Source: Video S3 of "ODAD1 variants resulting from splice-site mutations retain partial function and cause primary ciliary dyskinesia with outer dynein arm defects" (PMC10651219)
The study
The authors examine a 12-year-old girl with primary ciliary dyskinesia, an inherited disorder of motile cilia. She carries two different splice-site changes in ODAD1 (c.71-2A>C and c.598-2A>C), one from each parent. ODAD1 encodes part of the docking complex that attaches outer dynein arms, which are motors, to the microtubules of the cilium. Her samples are compared with those of people without the disease.

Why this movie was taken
It is one of two videos of the patient's ciliary activity; another video shows a control. Respiratory epithelial cells were brushed from a segmental bronchus, suspended in culture medium prewarmed to 37°C and filmed live by high-speed video microscopy on an inverted microscope. No fluorescent marker is described for this filming. Single panel. Recording was at 120 frames per second; the file has 240 frames, but its playback speed relative to real time is not stated. The two frames seen show no clock or scale bar.

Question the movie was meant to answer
What is the ciliary activity of this patient's airway cells, in rate and in pattern?

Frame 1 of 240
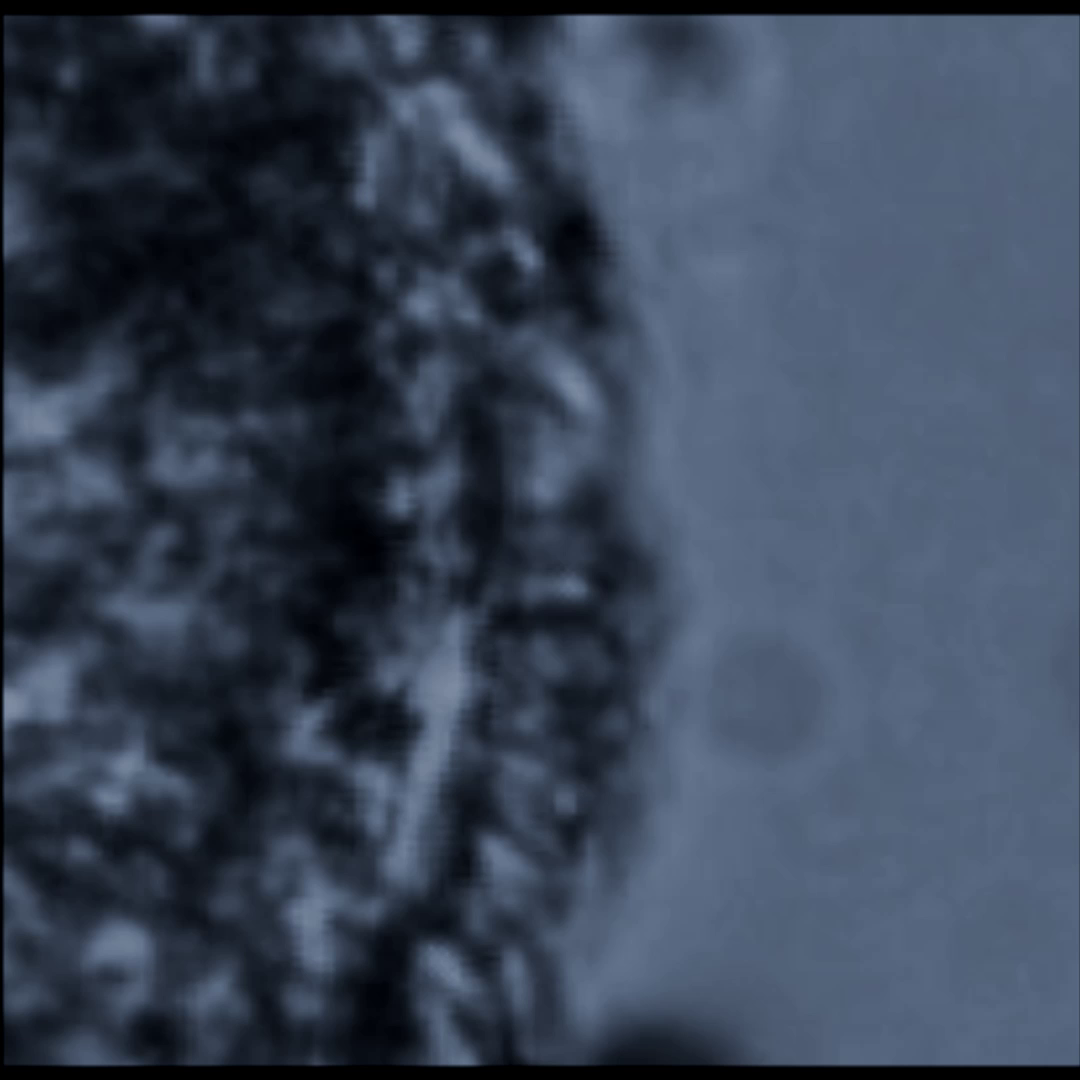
A strip of airway epithelium brushed from the bronchus lies with its apical face toward the open medium. In such tissue, each multiciliated cell normally carries a couple of hundred cilia, which beat in coordinated waves to move mucus along the airway. Each cilium bends because dynein motors slide neighbouring microtubule doublets past one another. Outer dynein arms supply much of the power and set the beat frequency, while inner arms mainly shape the bend. ODAD1 belongs to the complex that docks the outer arms onto the doublets, so two defective copies should leave cilia assembled but underpowered. In other patients with ODAD1 loss, most cilia are immotile or only twitch. High-speed filming now tests how often, how far and how coordinately this girl's cilia move.

The cells still hold together as a dense mass, and along their free edge a fringe of fine streaks, some pointing outward and others slanted, is probably the ciliary layer. Its presence would fit a motor defect rather than a failure to build cilia, although unlabelled contrast cannot show whether dynein arms are attached. The mixed slants could be cilia caught mid-stroke or resting at different angles, so one frame cannot establish rate, pattern or immotility.

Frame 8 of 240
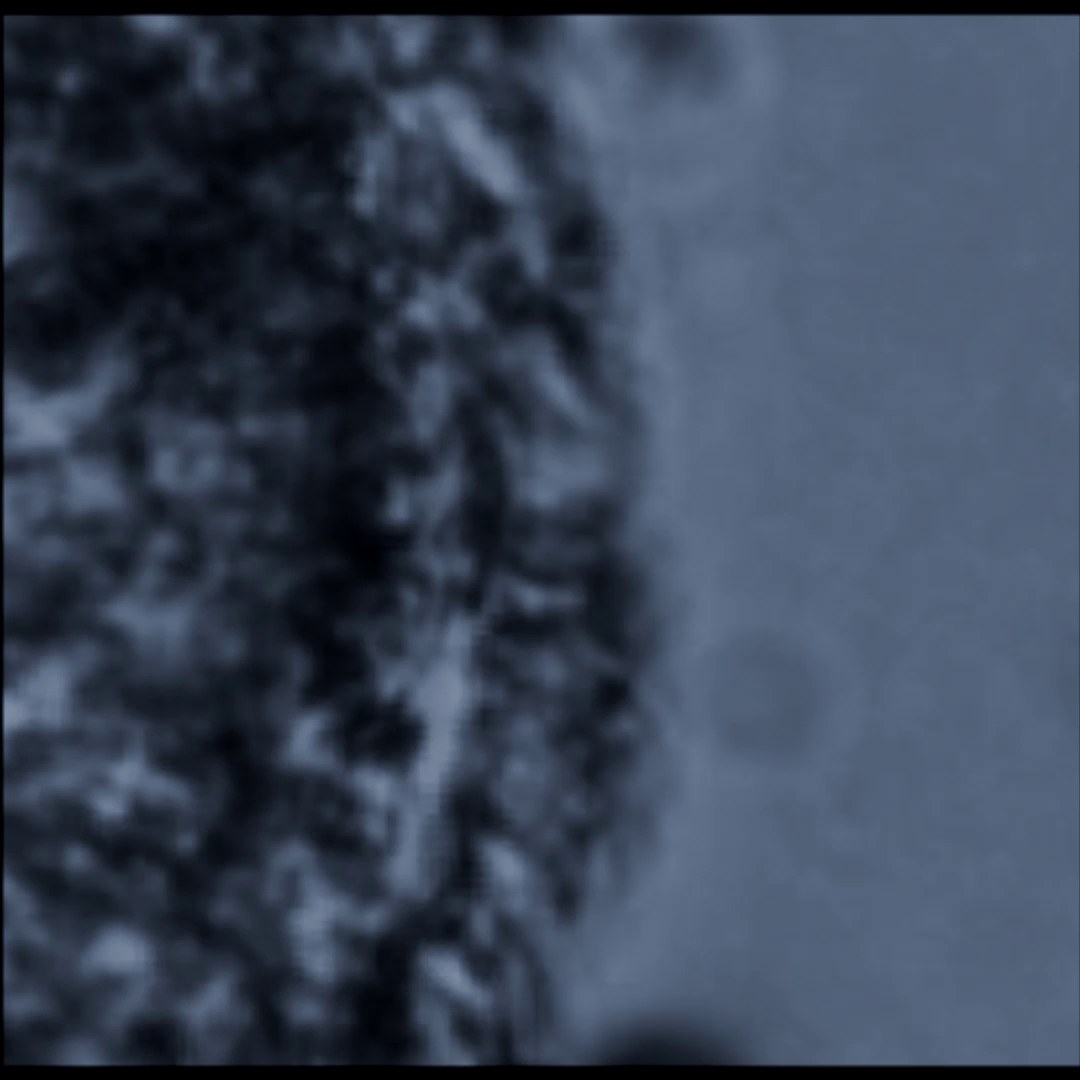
Some of this girl's cilia are moving, and so far each has moved only a little. Streaks within the fringe tilt, narrow or curve slightly while staying near their starting positions, and the cell mass behind them shifts far less than they do. The change is therefore mainly local bending rather than drift of the tissue. It builds gradually and differs along the edge: a streak projecting from the middle of the strip becomes thinner and slightly bent, slanted ones farther along lengthen or fade, and no sweep of the whole layer is visible.

If these are consecutive camera frames, about 58 ms has passed. Healthy airway cilia near 37°C typically beat at about 10–15 Hz, so they would cover more than half a cycle in that time. These cilia have covered less, which fits a slow beat, a short stroke or both. Weak bending by inner arms with few docked outer arms is one possible cause, but so brief a view cannot separate rate from reach. Cilia overlapping or beating toward the viewer could hide larger strokes, and this interval is too short for a frequency.

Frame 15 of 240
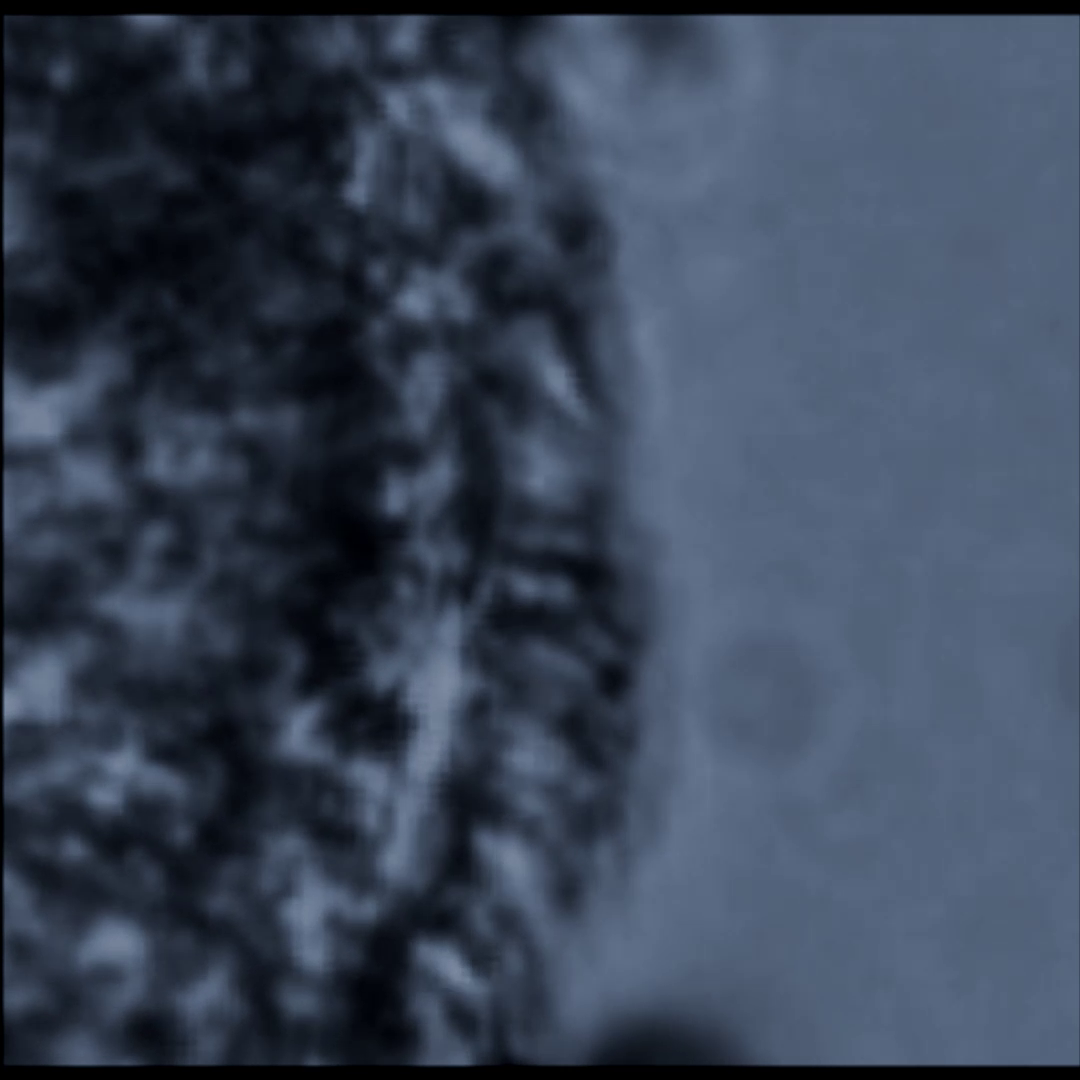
The cilia are still stirring weakly, without a complete power and recovery stroke. In the middle of the edge, where one streak stood out before, several now lie nearly parallel and point outward. Nearer the far end of the strip they take on a clearer slant, and the fringe there draws in slightly. These changes build up gradually and stay local, with no wave passing from cell to cell. If the frames are consecutive, about 117 ms has passed since the start, enough for a healthy cilium to finish at least one beat. That favours slow or small-amplitude bending, probably driven by inner arms, though strokes toward the viewer remain possible.

The bright border at the base of the fringe also shifts slightly inward, so part of the fringe's displacement may be tissue rocking rather than ciliary bending. A blurred round body in the medium nearby hardly moves, so there is no sign of strong flow, although it may lie outside the cilia's reach.

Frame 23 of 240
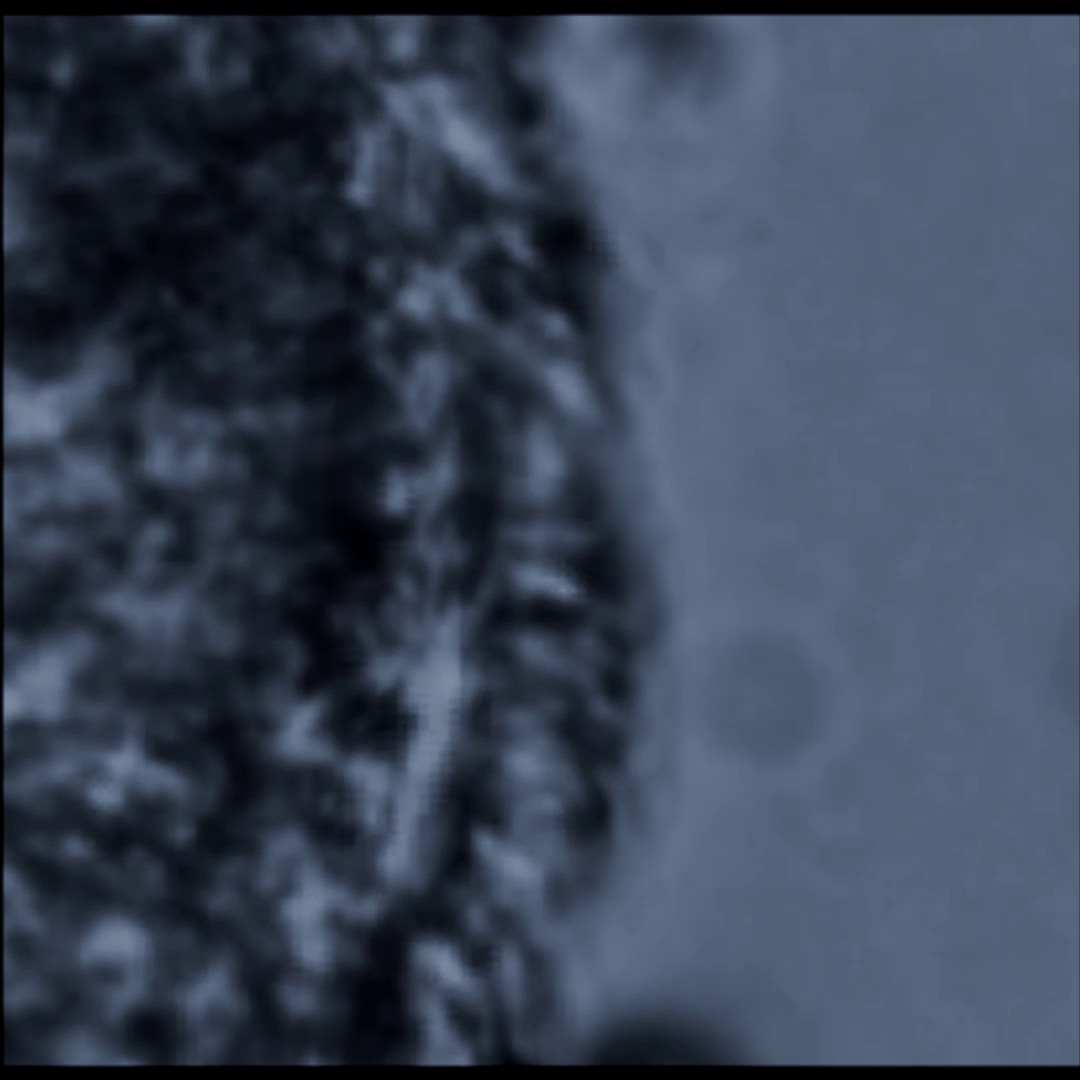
The activity now shows best in the upper part of the strip, where a group of cilia swings outward in one direction. A steep streak there leans over into a longer, shallower slant, turning by roughly 20° within about 60 ms, and a second streak emerges beside it. The lean builds through the interval without visibly reversing. The border beneath the fringe and the cell mass move much less, so this movement comes from the cilia, and tissue rocking explains little of it.

At the recorded rate the interval lasts about 67 ms, most of a beat for a healthy cilium. If this lean is part of one stroke, the beat is probably slower than normal, because the cilia have spent that time going one way only, though no full cycle can be timed yet. Cilia in the middle shift only slightly, so activity is uneven along the edge. Remaining inner arms could power such slow bending when few outer arms are docked. The nearby round body still barely moves, giving no sign of effective flow there.

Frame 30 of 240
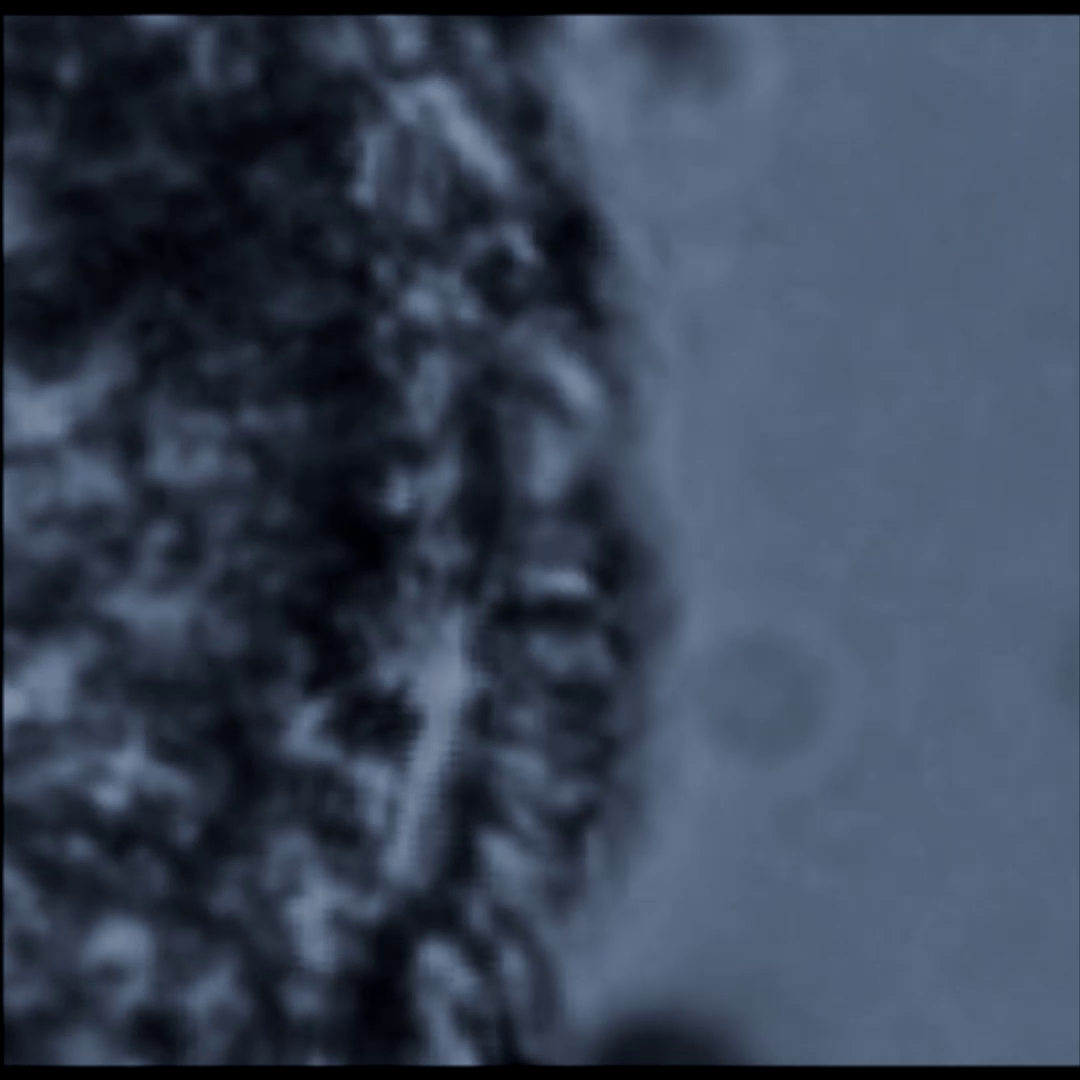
The upper cilia now complete their first full beat. Late in the interval the long slanted streak shortens and curves, and by frame 30 the group has come back close to the shape it had at the start of the movie. At the recorded rate, about 240 ms has passed, so one cycle in that time means roughly 4 Hz, where healthy cilia would have beaten two or three times. The cilia are therefore slow, and they do recover between strokes, which implies that their motors still switch the direction of bending.

Elsewhere the fringe is at other stages of its motion. In the middle, a tilted streak gradually levels until it points straight out from the cells, and the fringe tips beyond it push slightly farther into the medium. Lower down, blurred patches resolve into short slanted streaks. The cell mass moves much less, so the cilia themselves are bending. Slow bending of this kind fits inner arms working with few outer arms, though the movie does not show the arms. Neighbouring groups change at different times, but one cycle does not establish a wave.

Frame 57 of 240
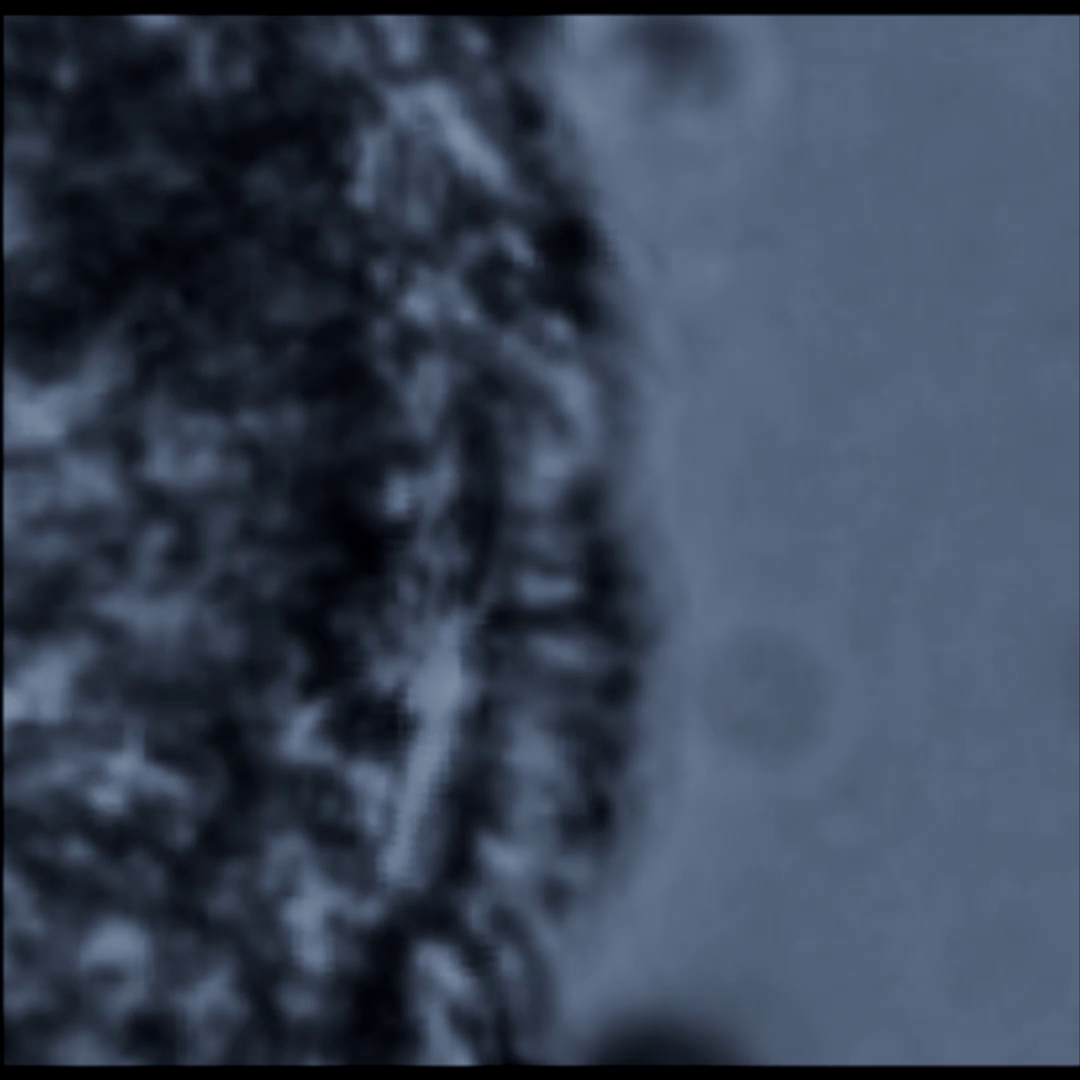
The same cilia keep flexing over small arcs around nearly fixed positions, and at least two groups bend out and come back. In the middle of the strip, a streak pointing straight out lengthens, arches and tips along the edge, then returns close to its starting angle. In the upper group, a curved streak straightens and steepens, then bows over again. The cell border rocks only slightly, so this is ciliary bending.

At the recorded rate the interval is about 225 ms, nearly one cycle of these cilia. Each excursion is a single beat, because the streaks pass smoothly through every intermediate angle, and the rate is a little over 4 Hz, well below normal. Early in the interval a small outward bulge of the fringe tips slides from the upper group toward the middle, so the beat is not simultaneous along this stretch. It could be a bend running along obliquely lying cilia, or neighbouring cilia beating in turn. Such slow, reversing bends fit inner arms still driving doublet sliding with few outer arms docked, which is inferred here. The neighbouring round body has hardly moved, so this motion produces no evident flow there.

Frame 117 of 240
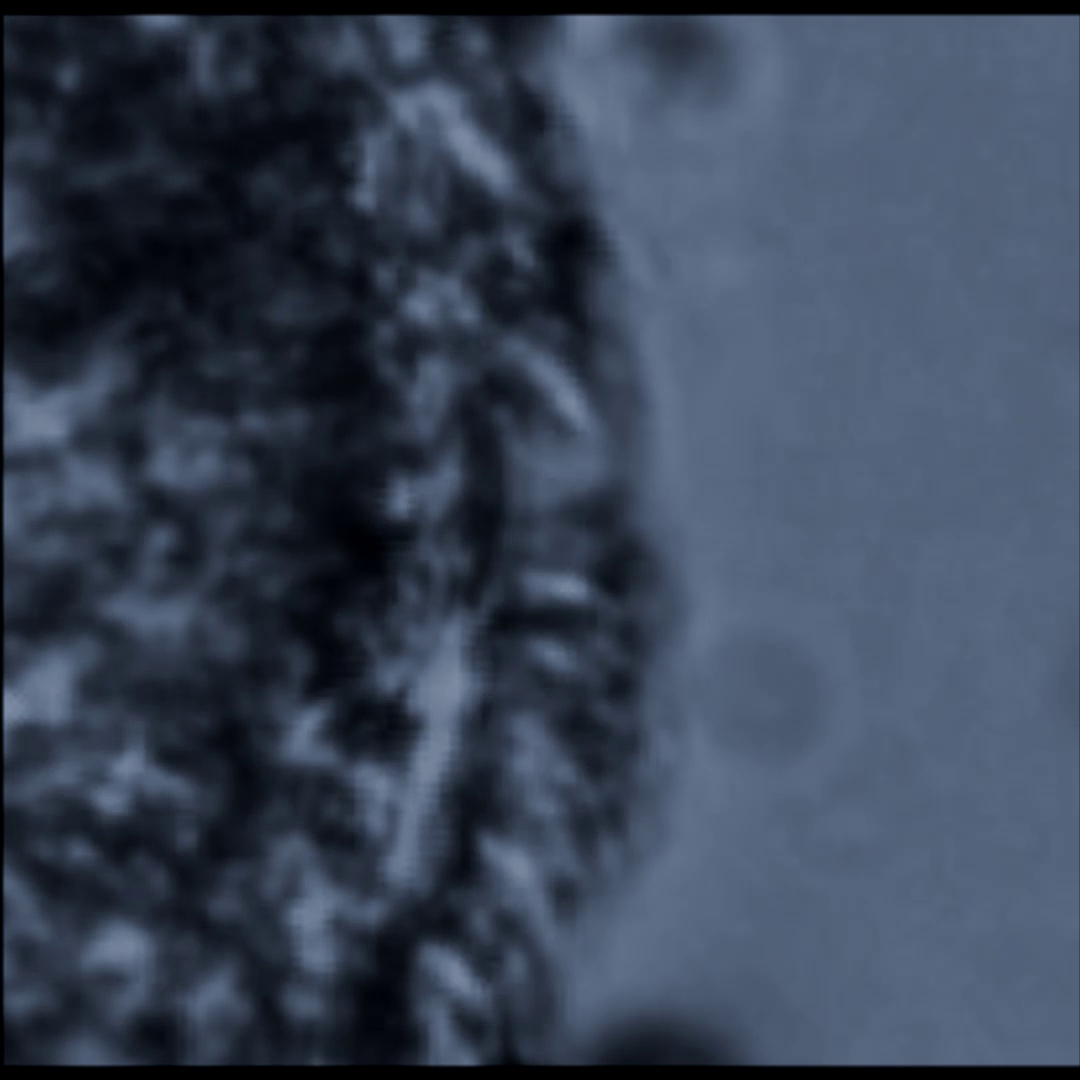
The upper and middle cilia are slow, repeating beaters rather than irregular twitchers. In the upper group, the slanted streak steepens, stays steep for part of the cycle, then bows back to nearly its starting shape, and it does this twice in the interval. In the middle, the outward-pointing streak arches, tips along the edge and straightens again on a similar timescale.

At the recorded rate this cycle lasts about 240 ms, or roughly 4 Hz, matching the earlier estimate. The cilia lower down also keep a rhythm, a little slower at about 3.5–3.9 Hz, so the strip is not driven at one common rate. In each upper-group beat, a bulge of the fringe tips runs toward the middle over about 80–100 ms and covers about one ciliary length. Bends travelling along obliquely lying cilia, or short-range coupling between neighbours, could produce it; no wave continues along the whole edge.

In algae lacking outer arms, inner arms sustain a beat at well under the normal rate; the same is probably happening here, although cooling of the medium could also slow the cilia. The cell border rocks only slightly and the round body has hardly moved in half a second, so there is still no evident flow there.

